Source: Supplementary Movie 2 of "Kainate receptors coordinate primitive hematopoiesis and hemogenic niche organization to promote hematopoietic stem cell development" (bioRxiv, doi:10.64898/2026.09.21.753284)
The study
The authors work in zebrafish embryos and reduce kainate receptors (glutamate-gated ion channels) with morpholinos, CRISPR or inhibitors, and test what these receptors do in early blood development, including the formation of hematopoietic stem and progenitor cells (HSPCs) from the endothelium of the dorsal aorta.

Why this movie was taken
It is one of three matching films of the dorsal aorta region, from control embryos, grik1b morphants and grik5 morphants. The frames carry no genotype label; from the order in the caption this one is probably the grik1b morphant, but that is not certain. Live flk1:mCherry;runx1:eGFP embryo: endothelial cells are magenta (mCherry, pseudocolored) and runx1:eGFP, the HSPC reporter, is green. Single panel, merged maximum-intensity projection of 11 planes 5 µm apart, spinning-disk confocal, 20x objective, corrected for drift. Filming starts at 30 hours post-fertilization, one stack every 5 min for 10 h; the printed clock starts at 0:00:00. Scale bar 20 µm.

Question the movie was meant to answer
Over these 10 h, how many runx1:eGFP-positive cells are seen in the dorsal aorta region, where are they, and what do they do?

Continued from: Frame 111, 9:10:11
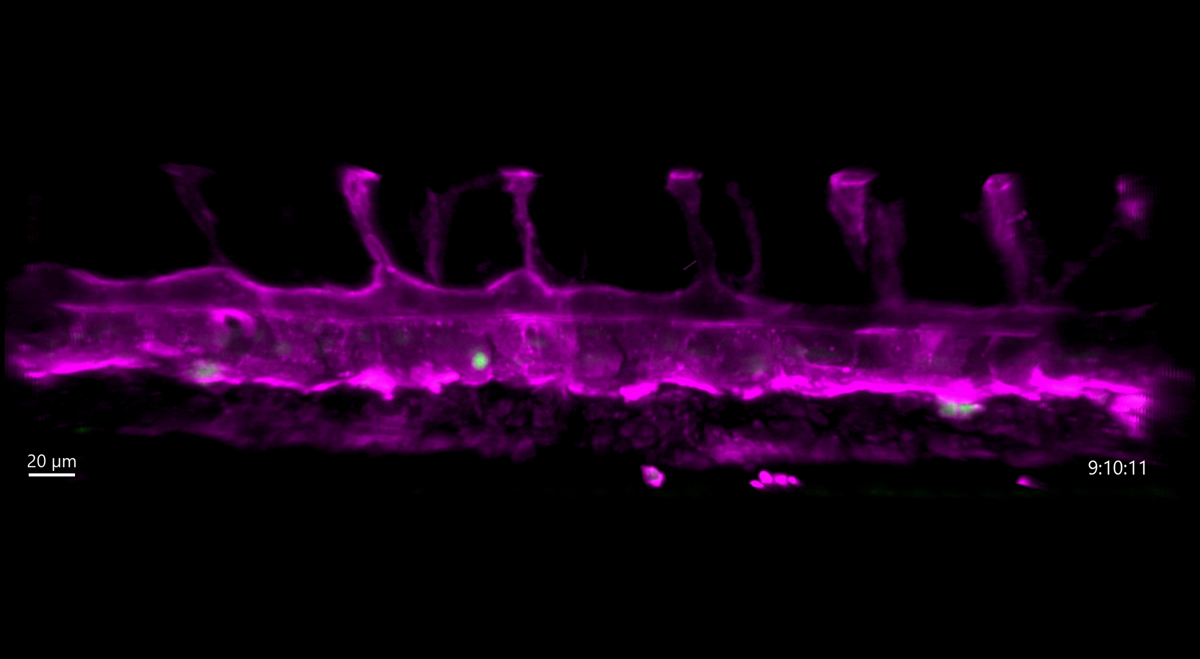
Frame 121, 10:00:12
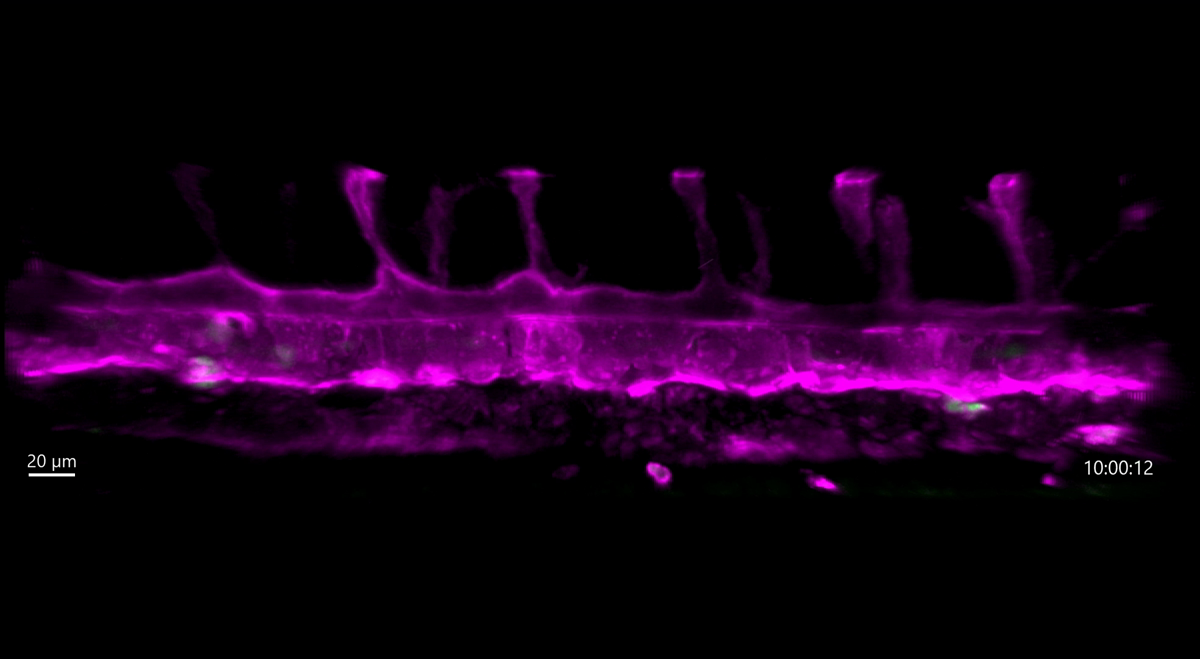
The filmed period ends with one possible release. At the edge of the filmed region, the mCherry-bright, weakly eGFP-positive cell that had rounded beneath the aortic floor sends material down into the venous region from 9:10. By 9:30 a separate body lies there, stretched at 9:35 and rounded at 9:40, some 17 µm below and along from its start. Its eGFP matches what was lost under the floor, and other mobile mCherry-bright bodies within the vein have almost none. This fits a progenitor detaching, but eGFP nearly vanishes at 9:20 to 9:25, some mCherry stays behind, and a phagocyte that had taken up an eGFP cell could look alike.

The main candidate now appears as two touching eGFP-positive cells under the floor, one rounded and one tapered, neither released. Toward the other end, the dimmer candidate becomes lobed by 9:25, shows two stacked lobes from 9:45 and three at 10:00. Division or late bending could explain this; a passing blood cell may add a lobe only at the end. A third faint floor patch nearby stays in place. The round eGFP cell in the aorta is gone by 9:20, consistent with circulation.

The arching intersegmental sprout draws back from its neighbor, so a lasting connection is not supported.

Hemogenic output over 10 hours is sparse and slow; this film alone cannot attribute that to Grik1b loss.

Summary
Hemogenic endothelial cells in the aortic floor switch on runx1, bend outward and, in other zebrafish work, release HSPCs toward the vein. Here that program is sparse and slow. At 0:00 a bright flat floor cell and, toward the other end, a dimmer one carry eGFP, with fainter wall patches; most bright eGFP bodies lie in the venous region and are probably not products of this floor. From 0:35 to 0:45 round eGFP cells begin passing along the aorta. The main candidate compacts at 3:00, shows two lobes at 3:10 and resolves by 6:05 into a slender floor cell and a ball beneath it; these converge by 8:45 and lie side by side at 10:00, unreleased. The dimmer candidate rounds from about 8:15 and is lobed by 9:45. A weakly eGFP-positive, mCherry-bright cell at the edge of the filmed region rounds under the floor by 6:15 and probably detaches between 9:10 and 9:40. Bright venous eGFP bodies disappear, the last after fragmenting by 6:30. Mobile mCherry-bright, mostly eGFP-negative bodies fit phagocytes with endothelial debris.

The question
Partly answered. Three sites in the floor hold convincing eGFP-positive cells: the main candidate (one cell at first, probably two later), the dimmer one at the other end, and the edge cell from about 4:30; one or two faint patches are uncertain. One possible release is seen, at 9:10 to 9:40. Beneath the floor, about six compact eGFP bodies and some specks at 0:00 fall to one bright body with a small neighbor and specks by 2:30, and none of these by 6:35. Many transient cells in the aorta are circulating and are not counted. An exact total is not possible: projection mixes depths, planes 5 µm apart and five-minute gaps can hide cells, and eGFP alone does not prove HSPC fate. In the companion film that is probably the control, lasting eGFP objects above the same brightness number 15 early and 8 late, against 5 and about 3 here. That agrees with few HSPCs, but it is one embryo each, with unlabelled genotype and possibly different display settings.

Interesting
First, the main candidate rounds, shows two lobes and later sits as two cells under the floor for hours. Hemogenic cells can divide during emergence (PMC6105311), so one may have divided here. I am fairly confident of two cells by 6:05, less of a division. Single-cell photoconversion with nuclear and membrane markers, in control and morphant embryos, would test this.

Second, the edge cell leaves the floor with about as much eGFP as the floor loses. It may be the film's only HSPC release, or a phagocyte carrying eGFP: macrophages take up material from newly formed HSPCs in the zebrafish tail niche (PMC9524573). An mpeg1 reporter and finer planes would separate these.

Third, the venous eGFP bodies are lost early, some by fading in place or fragmenting. Runx1-positive cells may die after leaving the aorta, or these may be primitive myeloid cells. The loss is clear, the cause is not. Lineage tracing from the floor with live caspase and myeloid reporters would help, and mismatch-morpholino and mutant embryos would check for morpholino toxicity.

